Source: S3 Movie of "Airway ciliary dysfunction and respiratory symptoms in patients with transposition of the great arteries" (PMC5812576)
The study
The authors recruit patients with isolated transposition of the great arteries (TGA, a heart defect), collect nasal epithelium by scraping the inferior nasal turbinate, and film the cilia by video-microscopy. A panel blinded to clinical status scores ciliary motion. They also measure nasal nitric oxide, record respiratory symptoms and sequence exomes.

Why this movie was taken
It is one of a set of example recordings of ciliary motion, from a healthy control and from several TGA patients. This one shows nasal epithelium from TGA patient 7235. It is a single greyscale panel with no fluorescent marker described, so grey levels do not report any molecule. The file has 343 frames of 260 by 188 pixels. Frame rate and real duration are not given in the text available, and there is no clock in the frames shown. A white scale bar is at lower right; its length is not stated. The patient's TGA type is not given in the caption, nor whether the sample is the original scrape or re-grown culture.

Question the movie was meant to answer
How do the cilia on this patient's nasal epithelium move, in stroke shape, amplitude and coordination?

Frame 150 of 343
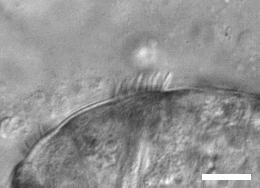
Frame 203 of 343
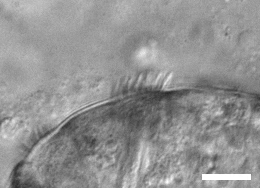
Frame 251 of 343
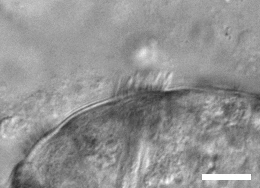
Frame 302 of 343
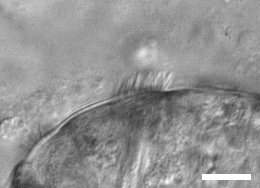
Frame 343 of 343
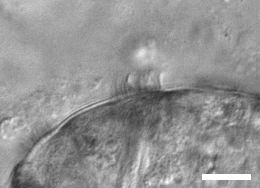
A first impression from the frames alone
Same period, different stroke asymmetry within one tuft. The edge cilium takes about 12 to 13 frames each way, while a mid-tuft shaft takes about 15 to 17 frames toward the flank and eight to ten back at the same overall period. Motile airway cilia normally have a faster power stroke than recovery stroke, so the mid-tuft shaft shows the expected asymmetry and the edge cilium lacks it. The edge cilium has no neighbour on one side, so hydrodynamic or steric environment might reshape stroke timing without changing frequency. A differently tilted beat plane or an intrinsic difference between axonemes are alternatives. A scorer judging only the conspicuous edge cilium would read a symmetric, low-reach beat.

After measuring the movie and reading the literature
Uneven mid-tuft cilium stroke is probably overlap
In this nasal-cell movie one bright streak in the middle of a tuft of cilia moves more slowly one way than the other while the cilium at the tuft's edge does not, but in 11 of 13 beats the foot of that streak jumps between two places, so it is probably more than one overlapping cilium.

What could not be tested comes first. No single edge and interior cilia were traced in the five other movies opened (0 of 5), there is no top view, and the overlapping mid-tuft shafts cannot be resolved separately when leftmost. Everything here rests on one tuft.

The question was whether an edge cilium and a mid-tuft cilium share a beat period but divide it differently. On the surface they do, less strongly than claimed. The movie is steady and its compression keyframes do not explain the beat. The edge cilium takes about 12.2 frames toward the flank and 13.0 back. The bright mid-tuft streak, read at a fixed height, takes about 14.4 and 10.9 at the same 25.3-frame period, leftward-slow in 10 of 12 cycles.

The streak is probably not one cilium. A cilium pivots on a fixed base. Near the surface the streak's foot shifts by more than 6 pixels in 11 of 13 cycles, usually from about 127 to 136 in one frame on the return, against 0 of 13 for the edge cilium and 0 of 12 for another interior shaft. In frames 249-252 a segment stays behind while a shaft rooted farther right sweeps away. When the mid shaft is held to a fixed base, it takes 11.3 and 13.9 frames, leftward-slow in 0 of 12 cycles. The same fit kept the sign in 12 of 12 cycles of a painted asymmetric cilium, though it shrank the effect.

Several results go against this reading. The streak's upper part looks continuous. The fixed-base fit is poor when leftmost. The one cycle without any hop (frame 92) still shows +3 frames. The painted single cilium also gave a false foot swing of 5 pixels, half the real one. I therefore put the overlap reading at about 75%.

The edge explanation fails separately: the one other interior shaft is timed like the edge cilium (12.1 and 13.1 in the fixed-base fit). Why any shaft has its timing was not tested, and the effective-stroke direction is unknown, so 'expected asymmetry' was an assumption.

The paper shows this movie as incomplete stroke and codes patient 7235 as asynchronous/dyskinetic plus incomplete stroke at 7.2 Hz, so scoring was not limited to amplitude. No stroke timing was found in the parts read. The nearest paper opened, PMC3562218, already measures stroke durations from a marked base and tip. What remains is ordinary: same-period beating, with the mid streak's leftmost turn 2-8 frames after the edge cilium's.

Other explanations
1. One true mid-tuft cilium with ordinary slower leftward and faster rightward strokes, its lower half hidden by a neighbour so that only the foot tracing hops, about 15%. For: continuous upper trace, 10 of 12 cycles positive, and the no-hop cycle with L-R=+3. Against: foot hop 11 of 13, fixed-base fit 0 of 12 positive.

2. Projection or fixed-row sampling as the main cause (tilted plane or bent tip), about 7%. For: single view, mostly the upper shaft visible when leftmost. Against: similar at rows 74-76. It may add to the main explanation.

3. Edge environment (hydrodynamic or steric) making the edge cilium symmetric, under 3%. Against: the one other interior shaft traced has edge-like timing. Only one edge cilium was available.

4. Compression, drift or repeated frames, under 1%.

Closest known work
Nearest: PMC3562218 (passages read), nasal cilia at 355 fps, measuring power-stroke and recovery durations and pauses from a base point and tip points on ten cilia per patient. Same: stroke timing per cilium. Differs: cilia on distinct edges, isolated ciliated cells excluded, no edge-versus-interior comparison in the parts read. Nothing firmly new is left beyond it.

PMC4518617 (opened): abstract on tip tracking of isolated nasal cilia and kymography; no position effect.

PMC5510807 (passages read): states the ordinary two-stroke asymmetry of airway cilia.

PMC3555703 (passages read): ependymal power/recovery path angles; recalls that human respiratory cilia beat forward and back in one plane.

PMC6197291 (abstract only): single isolated tracheal cilia keep an asymmetric beat, also in viscous solution, so having no neighbour does not by itself abolish asymmetry.

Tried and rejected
Tracker-free local speeds gave right/left ratios of 0.86-1.05 for x 126-144 at rows 72-80, no support for a fast rightward mid stroke, but they mix all shafts. An earlier ridge-following of the third shaft jumped to the edge cilium and was redone with a tight start. Two light ridges were present after 13 of 13 left turns, but there was no negative control and neighbours are always nearby, so this is not counted. Fits at bases 124 and 126 and in the left part of the tuft (116, 118) were too poor to use. Kymographs of S6A and S5 gave no clean single shafts.

